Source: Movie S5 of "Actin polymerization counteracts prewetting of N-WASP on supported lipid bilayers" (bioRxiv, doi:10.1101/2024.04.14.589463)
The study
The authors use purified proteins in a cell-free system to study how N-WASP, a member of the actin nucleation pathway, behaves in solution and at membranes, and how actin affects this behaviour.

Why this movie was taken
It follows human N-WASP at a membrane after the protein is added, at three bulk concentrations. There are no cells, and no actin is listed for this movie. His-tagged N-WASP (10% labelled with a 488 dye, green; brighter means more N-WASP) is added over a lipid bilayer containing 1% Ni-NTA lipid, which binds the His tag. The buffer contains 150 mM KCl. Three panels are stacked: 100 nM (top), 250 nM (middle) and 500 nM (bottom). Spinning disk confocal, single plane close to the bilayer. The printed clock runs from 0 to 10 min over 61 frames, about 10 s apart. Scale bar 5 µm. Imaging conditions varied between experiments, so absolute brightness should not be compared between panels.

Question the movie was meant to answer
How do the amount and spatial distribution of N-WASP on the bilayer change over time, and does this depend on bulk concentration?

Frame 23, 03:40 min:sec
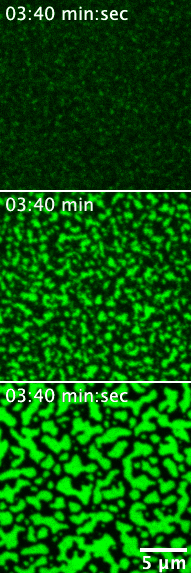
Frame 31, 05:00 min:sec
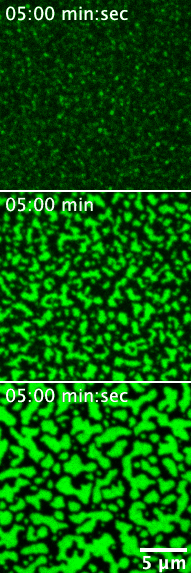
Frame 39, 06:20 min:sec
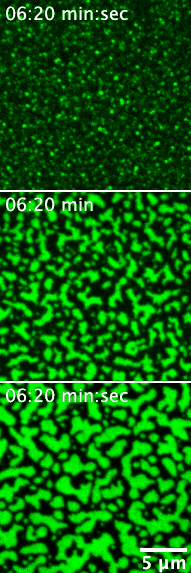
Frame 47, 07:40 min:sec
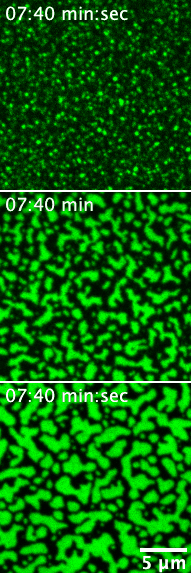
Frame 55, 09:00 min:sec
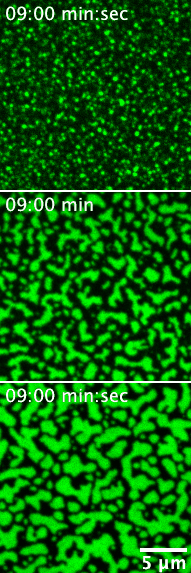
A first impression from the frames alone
Even tiny satellites neither wander, merge nor vanish for about 7 min. Seen: several satellites, including a pair beside the upper-left domains and spots in the C-shaped domain's pocket, can be matched at the same places from about 03:00 to 10:00. Known: small liquid patches free in a fluid bilayer should diffuse, and small ones should lose molecules to larger neighbours. Inference: a stiff domain interior explains slow rounding but not the absence of translation, so satellites may be pinned to the support or to bilayer defects, or dragged by many tethers. Their survival separately suggests little transfer of molecules through the sparse layer. Two kinds of arrest, of translation and of exchange, may therefore coexist.

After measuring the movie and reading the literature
Tiny N-WASP patches stay frozen on lipid membrane
In one field, 14 of 14 half-micrometre patches of the actin-regulating protein N-WASP kept their place for 7 minutes, although the paper's bleaching test on similar samples shows that the lipids beneath flow freely.

The cause of the stillness could not be tested here: it needs bleaching of single patches, a lipid tracer in the same field, and a cushioned bilayer or vesicle. What follows separates the observation from its explanation.

Seen. In the 500 nM field, 14 of 14 isolated patches about half a micrometre wide keep their own peak within 0.25 um at all 41 times from 3 to 10 min, where chance gives 2. Thirteen could be tracked; they moved 0.012-0.139 um in all, an apparent diffusion coefficient near 1e-6 um2/s by comparison with simulated spots. The field itself drifts, but evenly. Their signal keeps up with large domains: 0.97 against 0.95 between frames 37 and 59.

Corrections. Merging is not absent. Dips to neighbours fill in, 3 of 14 patches lack a clear dip on some side at the end, and components fall from 93 to 81 by 6 min, then only to 79. A stricter detector kept only 7 of 14.

The stillness is not special to this panel: 124 of 127 spots in Movie S2, 113 of 116 in Movie S6, 175 of 180 at 100 nM and 25 of 27 at 250 nM end where they began, although a minority of tracks move, most at 250 nM.

Explanation. A stuck bilayer would make this trivial. In the source's Fig. S9, on other fields, the lipid dye recovers almost fully with a half-time near 16 s, whereas human N-WASP regains little in 5 min in dense and sparse areas alike. Independent tether drag falls short by about a hundredfold on a rough estimate. I favour arrest of the protein film, at about even odds, with contact with the glass or defects as the main rival. Liquid bulk droplets speak against a simple gel. Seven minutes of survival does not prove blocked exchange, because ripening may be slow.

Source. Straight kymograph stripes appear in Fig. 2c and Fig. 3a, and number density is flat after 164 s at 500 nM in Fig. S10, so the end of coarsening is already plotted. The text read does not discuss arrested motion; it stresses exchange and liquid features. Nephrin/Nck/N-WASP clusters on a similar bilayer keep fusing for 20 min. What is new is the patch-level count and motion limit beside a fluid lipid: real, modest, and a new case of a known kind of arrest (abstract only).

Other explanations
1. Pinning to glass or bilayer defects (about 30%, may coexist). For: isolated patches also stay, in every set measured. Against: DiL looks even and recovers; PEG-lipid is included and each bilayer was FRAP-checked. Needed test: cushioned bilayer or vesicle, cannot be run here. Nanoscopic defects not excluded.
2. Drag from many independent tethers only (about 10%). Estimate: 0.18 um2 x 14,000 Ni-NTA lipids/um2 (1%, 70 square Angstrom) gives about 2,600 tethers; DiL D about 0.7 um2/s (half-time 16 s, r 7 um) gives about 3e-4 um2/s, predicting MSD near 0.4 um2 at 360 s against about 0.002 measured. About 100-fold short, if tethers act independently and at this density.
3. Survival (not stillness) explained by intrinsically slow ripening or bulk supply: open; about 8% as sole explanation of the whole finding. Panel mean is flat after frame 31 (125.5 to 123.6), yet satellites keep pace with domains.
4. Immobile bilayer: against it, Fig. S9 in other fields; not measured here (about 2%).
5. Repeated frames or display artefact: below 1%; frames differ and jitter.

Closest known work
Nearest opened: PMC11648614 (PNAS version of the source; passages). Same experiment, plateau and kymographs; left as new is only satellite-level tracking and an upper limit on their motion, set against the fluid lipid.
PMC9361016 (opened, passages): nephrin/Nck/N-WASP clusters on a fluid Ni-NTA bilayer; same tether; differs because clusters expand and fuse over 20 min.
PMC9181613 (opened, passages): EGFR tail/Grb2 condensate on Ni-NTA bilayer, irregular domains in a sparse phase after coarsening; no arrest or satellite tracking in the passages returned.
PMC11909415 (opened, passages): Src condensates on bilayers by AFM, lipid FRAP control; no comparable tracking in passages returned.
PMC8811844 (abstract only): FUS LC condensates with kinetically trapped, arrested coalescence; same kind of arrest, no membrane in the abstract.
PMC13256346 (abstract only): theory of mobile tethers and wetting.

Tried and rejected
A size/contrast detector suggested half the satellites vanish (7 of 14); a test for a local peak at each place found 14 of 14 at all 41 times. Chained registration gave a false common shift of about 0.16 um; registration to the mean removed it. Whole-field drift, uneven drift, display limit and repeated frames rejected as causes. 'No merging' was narrowed because dips fill in and components fall. In Movie S2, only 1 pair of 127 initial spots shared one end peak in the last 10 min; earlier fusion was not counted, so the movie's 'coarsen and fuse' title is not refuted.

